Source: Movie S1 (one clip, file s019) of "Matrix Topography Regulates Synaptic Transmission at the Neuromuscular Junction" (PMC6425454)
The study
The authors grow mouse myotubes, from primary myoblasts or the C2C12 line, on Matrigel-coated poly(urethane acrylate) that is flat or carries grooves 200 or 1600 nm wide. Mouse cortical neural stem cell neurospheres are then plated on the myotubes and cocultured for about 7 days; control cultures have no neural stem cells.

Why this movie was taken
It belongs to the contraction tests, in which glutamate (an excitatory neurotransmitter) or curare (a blocker of acetylcholine receptors) is added to the culture. The file carries no caption, so the muscle cell source, substrate, drug and presence of neural cells in this clip are not known. It is a single unstained view from a camera on an inverted microscope, with no fluorescent marker; the pinkish colour reports nothing specific. Videos were recorded at 30 frames per second; many frames are repeats. A small clock at top right is hard to read. No scale is given.

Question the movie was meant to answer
Do the myotubes move or contract during the recording, where, and does this change over time?

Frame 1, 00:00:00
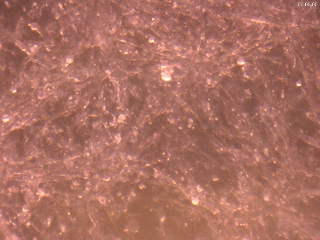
This culture is a sheet of skeletal myotubes, multinucleated fibres made when myoblasts fuse, which must build sarcomeres before they can twitch. When acetylcholine opens receptors on a myotube, the membrane depolarizes, the sarcoplasmic reticulum releases calcium, and myosin pulls on actin; calcium is then pumped back and the fibre relaxes, all within a fraction of a second to a second or so. In coculture, glutamate should excite the neurons, which would release acetylcholine onto the muscle, while curare should block that last step. Mature myotubes can also twitch without nerve, so movement alone would not prove a working synapse.

Here the cells form a dense, layered mat. Long thin strands, probably myotubes and their edges, run in local bundles that fan in different directions. I see no single shared axis, as grooves would be expected to impose, but this does not settle the substrate. Rounded, refractile bodies on the mat are probably dead or loosely attached cells and could serve as passive markers if fibres beneath them pull. Neurites cannot be told from thin myotubes without a stain, and no clear neurosphere stands out. One still frame cannot show whether any fibre is contracting or at rest.

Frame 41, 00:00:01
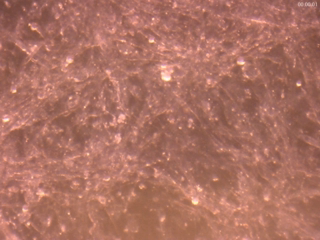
At least one myotube is already contracting in this first second. The broad oblique bundle at the right-hand margin, beyond the sparse patch low in the mat, slides back and forth along its own axis, in opposite positions in successive distinct images. That is what repeated calcium release and reuptake would produce: myosin shortens the fibre, and adhesions and stretched neighbours pull it back. A thin straight fibre in the upper left and a short strand below the paired rounded clusters also appear to shift once.

The movements are only a small fraction of a fibre's width, and most of the mat and the refractile bodies on it hold still. This is therefore weak, local twitching rather than a coordinated pull. The softening of fine texture across the whole mat at the same time is a recording effect and not contraction.

Active fibres must have working sarcomeres and receive or generate depolarizations. Primary mouse myotubes can contract without innervation (PMC6190753), so the twitching does not by itself show that neurons are driving them.

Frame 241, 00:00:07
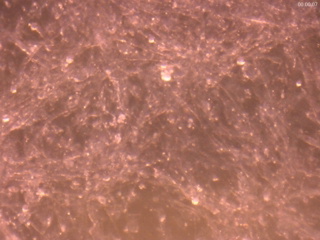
Several myotubes twitch through these six seconds, each on its own schedule. The oblique bundle at the lower right margin moves along its axis in every second distinct image, about three twitches every two seconds. Distinct images come only about three times a second, so this is near the fastest rhythm that can be followed, and a faster one could look the same.

The strand running down from the bright cell cluster past the paired rounded clusters is pulled at irregular times. The short strand below those clusters jumps about once a second before pausing. The thin straight fibre in the upper left slides along its length twice, some two and a half seconds apart. Most displacements last one image, occasionally two, so shortening and relaxation fit within roughly half a second.

Because the fibres do not move together, they probably have separate pacemakers or separate inputs. Younger cultures of primary mouse myotubes, grown without nerve, likewise show some sparse and some tonic spiking (PMC6190753). Neural drive remains possible, but nothing here shows it. The rest of the mat is still, so each pull is absorbed locally by adhesions and neighbours.

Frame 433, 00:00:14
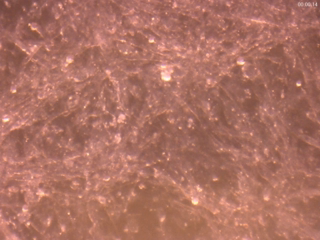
The active myotubes keep twitching, and a fifth site joins them. The bundle at the lower right margin continues its fast rhythm, becomes hard to follow for about a second near 00:00:11, and then reappears. That gap could be a real hesitation, or the rhythm slipping against the sampling as it slows.

The short strand below the paired rounded clusters fires a quick series, several twitches within about five seconds. The thin straight fibre in the upper left slides along its length twice more. A small curved strand beside the open patch low on the left jumps three times, at intervals of roughly two to three seconds. Away from these sites, the oblique strand leading to the bright rounded cell and the row of refractile bodies near it show no clear pull.

Fibres with different intervals in one mat argue against a single rhythmic source driving them all. Each is probably set by its own membrane excitability, by separate inputs, or by both. The twitching also means that acetylcholine receptor block, if present, has not silenced this muscle, since spontaneous twitches do not need those receptors.

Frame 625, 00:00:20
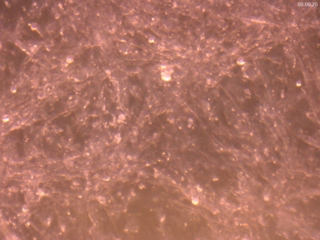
The fastest myotube is slowing. The bundle at the lower right margin still twitches along its axis, but the spacing grows from about two-thirds of a second to about one second by the end of this stretch, and it now clearly rests between pulls. Fewer depolarizations reaching it, or slower recovery of its own excitability, would both lengthen the gaps; falling force would instead shrink the pulls, and they do not shrink clearly.

Other sites fall quiet at the same time. The thin straight fibre in the upper left does not move, and the short strand below the paired rounded clusters stays still after its earlier series. The strand running up to the bright cell cluster keeps twitching irregularly, and the curved strand low on the left moves once.

The rounded bodies show no rocking or drift on this time scale, so no strong flow of medium is visible. The slowing therefore comes without any sign of drug arriving, although gentle addition elsewhere could go unnoticed. Spontaneous activity that waxes and wanes would explain it as well.

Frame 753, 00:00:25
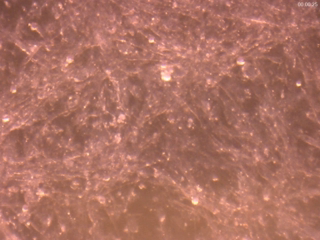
The bundle at the lower right margin slows further, with a twitch every 1.3 seconds or so, and each pull is as large as before or larger. Full-sized pulls at longer intervals point to less frequent excitation of this myotube rather than failing sarcomeres: when it fires, calcium release and myosin still shorten it fully.

The short strand below the paired rounded clusters twitches again after several quiet seconds. The curved strand low on the left moves twice, both times in the same image as a twitch of the marginal bundle, though over the recording so far their timing has not been locked. The strand up to the bright cell cluster moves occasionally. The arched strand in the middle of the mat and the chain of refractile bodies below it show no comparable pull.

The mat as a whole does not shift, so adhesions still confine each contraction to its own fibre. The rounded bodies do not jostle, and no arrival of fluid is visible. Less frequent neural drive, a change in the fibre's own pacemaking, or a drug already present could each slow it.

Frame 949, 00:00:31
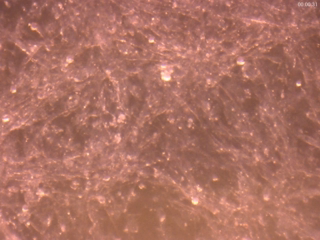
The bundle at the lower right margin reaches the end of its run. It twitches near 00:00:26, once more near 00:00:29 with a full-sized pull after a three-second gap, and then stays at rest for the remaining two and a half seconds. The rhythm has stretched from under a second to several seconds before stopping, which suggests that excitation became rarer while the contractile machinery still worked.

The rest of the active sites do not stop with it. The short strand below the paired rounded clusters twitches three times, about two seconds apart. The strand up to the bright cell cluster and the curved strand low on the left also move. A block acting on the whole dish might be expected to affect neighbouring fibres together, but fibres differ in how far they depend on acetylcholine, so uneven stopping does not exclude one.

No rocking of loose bodies or spread of movement accompanies the stop. A spontaneous bout ending in one fibre is the simplest reading, but loss of local neural input would look the same. Most of the mat holds its position throughout, with no sign of building tone or peeling.

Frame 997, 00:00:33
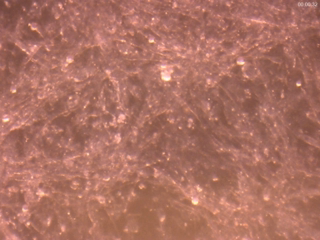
The bundle at the lower right margin stays at rest through this last second or so (the recording's own clock reads 00:00:32), about four seconds after its last twitch. That silence is longer than any earlier gap in its run, so its bout has probably ended, although its spacing had already stretched to three seconds and another twitch could still come.

The other fibres are also nearly quiet. The thin straight fibre in the upper left, the short strand below the paired rounded clusters and the curved strand low on the left all keep their positions. The strand running up to the bright cell cluster shows only a trailing shift at the start and a faint one at the end.

A quiet second is not unusual for fibres that twitch every two or more seconds, so it does not show a new block. Resting fibres here have shown that they can contract, which argues against immature sarcomeres as the reason for their present stillness. Absent drive, blocked receptors or a pause in spontaneous firing remain possible.

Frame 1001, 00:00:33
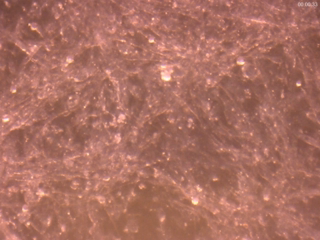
The myotubes show no twitch over this brief moment at the 33-second mark. In the right-hand part of the mat, the broad oblique bundle at the margin, which had twitched until about 00:00:29, lies in its resting position, as do the elongated refractile body and the rounded cell beside the sparse patch.

The light over the lower mat begins to fall slightly. The change ignores cell borders, so it is not a response of the cells.

The interval holds at most one fresh image, so it says little about fibres that twitch every few seconds. The bundle is held by passive tension and adhesion between contractions. Its continued rest supports an ended bout rather than lost contractility, because its last pulls were full-sized. Why its excitation ceased, whether from its own membrane, a missing neural input or blocked receptors, cannot be read from its position.

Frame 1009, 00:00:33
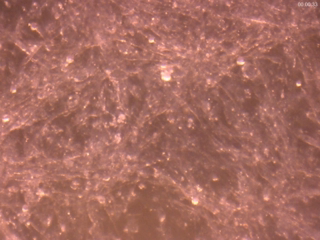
The myotubes make no visible twitch over this fraction of a second, while the light on the culture dims, most strongly over the lower mat. The dimming crosses cells and bare patches alike, so it comes from the illumination, perhaps from someone's hand or body over the dish, and does not report a change in the fibres.

The bundle at the lower right margin stays in its resting position, as does the short strand below the paired rounded clusters. The oblique strand leading to the bright rounded cell and the beaded chain above it hold their spacing.

The bundle had already stopped twitching about four seconds before the light fell, so whatever is shading the culture cannot have stopped it by adding a drug now. The interval contains only about one fresh image. It cannot show whether the fibres that had been twitching every few seconds have also stopped.

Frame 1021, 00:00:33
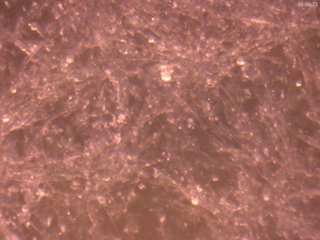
The myotubes show no clear twitch over this fraction of a second, and the dimming of the culture deepens slightly. In the left-central part of the mat, the two rounded clusters and the crescent-edged cell below hold their spacing, and the short strand beneath the clusters, which had twitched repeatedly before, lies at rest. A faint shift in a short strand farther left is close to the limit of what can be detected and may owe something to the changing light.

Stillness across such a short gap is expected even in active muscle. These fibres have spent most of their time relaxed, with calcium back in the sarcoplasmic reticulum, and have twitched at intervals of a second to several seconds. The rounded bodies are not visibly rocking, so if someone is working over the dish, no strong flow has reached this field.

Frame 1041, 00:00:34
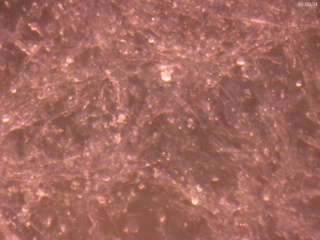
The myotubes again show no clear twitch over this fraction of a second, with the culture still dimly lit. In the lower right part of the mat, the elongated refractile body in the sparser patch keeps its distance from the bright rounded cell, and the oblique strands around the patch stay straight. The marginal bundle beyond it remains at rest, now more than five seconds after its last pull.

This bundle is the informative fibre here, because its earlier twitches were easy to follow against the sparse patch. Its rest position therefore means that it is not contracting in these images, rather than that contraction is too small to see. The cause is still open: its pacemaking may have paused, its neural input may have fallen away, or its receptors may be blocked. The other active strands have longer and less regular intervals, so their quiet over so short a time means little.

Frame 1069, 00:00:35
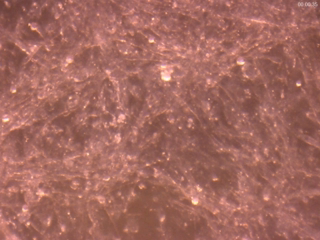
Two myotube sites twitch in this interval of about a second while the culture is still dimly lit. The small curved strand beside the open patch low on the left jumps once. A moment later the strand running up to the bright cell cluster is pulled strongly. Neither movement spreads through the mat, and the oblique strand leading to the bright rounded cell, the beaded chain and the elongated body in the sparser patch hold their spacing.

Contraction has therefore not ended across the field, although the bundle at the lower right margin stays at rest. The two sites move in successive images rather than together, which fits fibres firing independently, though one pair of events cannot exclude a link between them.

If the dimming marks someone adding a drug, no uniform block of contraction is evident so far. Curare would in any case be expected to stop only twitches that depend on acetylcholine, and it would need time to reach these cells.

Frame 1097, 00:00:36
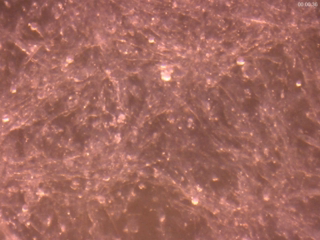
The strand running down from the bright cell cluster contracts again in this second. It lies displaced at the start, relaxes, and is pulled again shortly after 00:00:36, so one shortening and relaxation cycle is followed by another in well under a second. The change is confined to this strand. The bright cluster and the rounded cell to its right keep their places, so the pull is too weak, or the adhesions too strong, to move them visibly.

The other sites stay quiet, including the bundle at the lower right margin and the short strand below the paired clusters.

The active strand runs toward a denser region where many processes converge. Neural cells may have settled there and could be exciting it, but myotubes overlapping on one another would look the same, and primary myotubes can also contract without nerve. The twitches alone are therefore not evidence of innervation. They do show that this fibre has working excitation-contraction coupling while the light is still low.

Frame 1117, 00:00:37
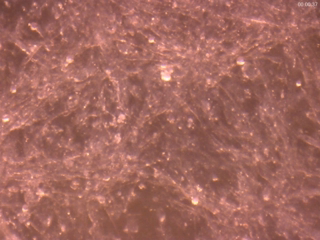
The strand beside the paired rounded clusters, running up to the bright cell cluster, completes its twitch. It is still displaced as the interval opens and back near rest in the next image, about a third of a second later. Relaxation this quick fits calcium being pumped back into the sarcoplasmic reticulum while the stretched surroundings restore the fibre's length.

The fibres bordering the open patch in the lower centre keep their arched course, and the oblique strand running from that arch to the bright rounded cell shows no clear pull. The bundle at the lower right margin stays at rest.

The arch may carry steady tension from non-muscle actomyosin in the cells along its edge, as curved borders often do in other cell sheets, but the image cannot confirm it. Twitching is therefore limited to particular fibres at any moment, and most of the mat acts as a passive support around them.

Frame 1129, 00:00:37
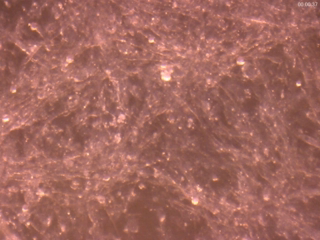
The myotubes show no clear twitch in this fraction of a second, when the light on the culture is at its lowest. In the lower left of the mat, the roughly parallel strands keep their course, and the crescent-edged cell on them and the two rounded clusters beyond hold their spacing. The marginal bundle, the short strand below the clusters and the curved strand beside the open patch are all in their resting positions.

The interval adds only about one fresh image, and these fibres twitch seconds apart, so rest here does not mean that activity has ended. It does show that the low light brings no immediate common contraction of the field. A strong, shared excitatory drive would be expected to make fibres move together, and the mat gives no sign of that. The parallel strands are held by passive tension and adhesion, and whether they can contract at all is unknown.

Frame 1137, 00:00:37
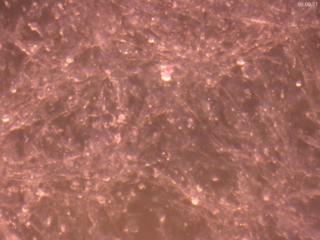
The myotubes make no clear twitch in this short interval, as the light on the culture starts to recover. The oblique strand from the arched border to the bright rounded cell keeps its length, and the beaded chain above it and the paired clusters farther up hold their spacing. The strand beside the clusters, which twitched about a second earlier, lies near its resting position.

Only about one fresh image falls here, so the test is weak. The active fibres in this mat spend most of their time relaxed, with brief twitches in between, and a fraction of a second without one is expected. The bundle at the lower right margin remains silent, now more than eight seconds after its last pull. That is a longer and more meaningful quiet than any single short interval, but it applies to one fibre only and does not show why its excitation stopped.

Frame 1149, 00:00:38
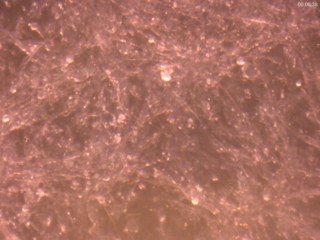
The myotubes show no clear twitch as the clock passes to 00:00:38 and the light returns almost to the level it had before it dimmed about five seconds earlier. The recovery is broad and ignores cell borders, so it marks the end of a passing shadow rather than a response of the cells. Someone may have been working over the dish, perhaps adding a drug, but that is a guess.

In the lower right of the mat, the broad oblique bundle at the margin stays at rest, and the elongated refractile body and the rounded cell beyond it hold their spacing. The loosely attached bodies show no rocking or drift, so no strong flow is visible.

The bundle had fallen silent before the shadow, and the strand near the bright cell cluster twitched during it. Neither the onset nor the end of the shadow therefore lines up with a simple start or stop of contraction.

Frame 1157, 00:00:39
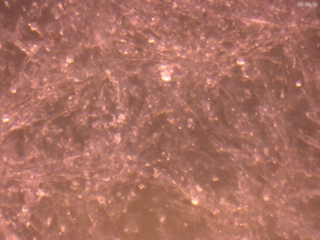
The small curved strand beside the open patch low on the left twitches as this interval closes, while the recording's own clock still reads 00:00:38. It had been at rest in the images just before, so this is a fresh contraction rather than a lasting shift. In the left-central part of the mat, the paired rounded clusters keep their spacing and the strands just below them stay at rest, so the pull remains local.

The light is back near its earlier level. The bodies on the mat do not rock or drift together, so no fluid movement is visible. If a drug was added during the shadow, this fibre has not been silenced by it yet; a drug added gently elsewhere in the dish would still need time to diffuse here. The fibre could also be firing from its own membrane, in which case blocking acetylcholine receptors would not be expected to stop it.

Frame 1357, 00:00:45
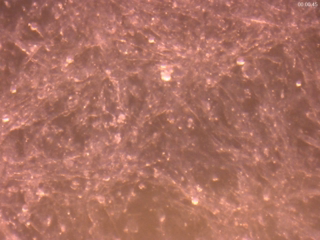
Several myotubes still twitch in the six to seven seconds after the light returned. The strand running up to the bright cell cluster moves at irregular intervals of one to two seconds. The curved strand low on the left twitches once, and the thin straight fibre in the upper left slides along its length near 00:00:42, its first clear twitch for about half a minute. That single full-sized pull after so long a silence shows that a resting fibre here can remain able to contract.

The bundle at the lower right margin stays silent, and so does the short strand below the paired rounded clusters.

This mixture gives no evidence of a uniform drug effect. Glutamate acting through connected neurons might be expected to raise activity in many fibres, and curare should remove twitches that depend on acetylcholine; the field shows neither a general burst nor a general stop. Slow diffusion, or twitching generated by the muscle itself, could account for that. The rounded bodies still do not rock, so no flow is visible.

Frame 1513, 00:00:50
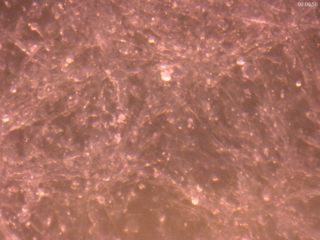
Myotubes are still twitching as the recording ends near 50 seconds. The short strand below the paired rounded clusters contracts twice, its first clear movement since about 00:00:30. The strand beside those clusters, running up to the bright cell cluster, moves a few times with smaller pulls than its strongest earlier ones, and the curved strand low on the left twitches once. Each fibre returns toward its resting position, so these are contraction cycles and not slow drift.

The bundle at the lower right margin remains silent, about 21 seconds after its last pull, and the thin straight fibre in the upper left does not move.

Fibres in this mat therefore start and stop separately, with pauses from one second to half a minute. That pattern fits muscle firing in independent bouts, as in younger primary cultures where some sites spike sparsely and others tonically without nerve (PMC6190753). Patchy neural input would look similar. The ring-shaped body and crescent-edged cell keep their places on this time scale, so the twitches stay confined by adhesion and passive tension.

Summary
Myotubes contract when depolarization releases calcium from the sarcoplasmic reticulum and myosin pulls on actin; they relax as calcium is pumped back. Motor neurons can trigger this through acetylcholine, though primary mouse myotubes can also contract without nerve (PMC6190753). In this mat, at least five strands, probably myotubes or bundles of them, twitch weakly and separately, each by a small fraction of a fibre's width, while most of the mat stays in place.

The most regular is a broad oblique bundle at the lower right margin. It twitches about three times every two seconds at first, slows to about one a second by 00:00:20 and one every 1.3 seconds by 00:00:24, gives a last full-sized pull near 00:00:29, and then stays silent to the end. Its pulls do not shrink as it slows, so excitation probably became rarer while its contractile machinery still worked. Other strands keep twitching irregularly, up to the last seconds.

The light dims from about 00:00:33 to 00:00:38 and recovers. Brief dimming at around 25 to 37 seconds also appears in five other clips of this set, so it probably reflects a repeated step such as adding a drug, but no clip states this. The marginal bundle stopped before the dimming here, and no fluid flow was visible.

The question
Yes, myotubes contract, at scattered sites: the bundle at the lower right margin, a strand from the bright cell cluster down past the paired rounded clusters, a short strand just below those clusters, a thin straight fibre in the upper left, and a small curved strand beside the open patch low on the left. Activity changes over time. The marginal bundle slows and stops, and the upper left fibre twitches several times before 00:00:12 and once more near 00:00:42. The short strand is busiest before 00:00:15, pauses after 00:00:30 and returns near 00:00:48, while the central and lower left strands continue throughout. No whole-field contraction is seen. With about three distinct images a second, very brief twitches could be missed, and the fastest rhythm could be an underestimate. Neither a general burst nor a general stop follows the dimming, so no drug effect can be read from this clip, and the twitches do not establish a working synapse.

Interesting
1. The active strands keep different rhythms, with pauses from one second to half a minute. They may be firing spontaneously, as younger primary cultures do, with some sites sparse and others tonic (PMC6190753), or receiving separate neural inputs. I am confident of the asynchrony, not its cause. Calcium imaging of muscle and neurons together, before and after curare, would separate these.

2. The strands fan in several directions, whereas several other clips of this set show fibres along one axis. A flat substrate would explain this, but upper layers escaping groove guidance is also possible; confluent C2C12 myoblasts without grooves also form domains of local alignment (PMC10019763). Myosin heavy chain staining layer by layer, on flat and grooved substrates, would test it.

3. Most rounded refractile bodies stay in place for 50 seconds, so they are probably attached. One oval body in the lower left creeps slowly by roughly a tenth of its width relative to its neighbours, which could be cell movement or a loose attachment. I am unsure of its identity. Viability dyes with desmin and neuronal markers would identify these bodies, and gentle flow would test their attachment.

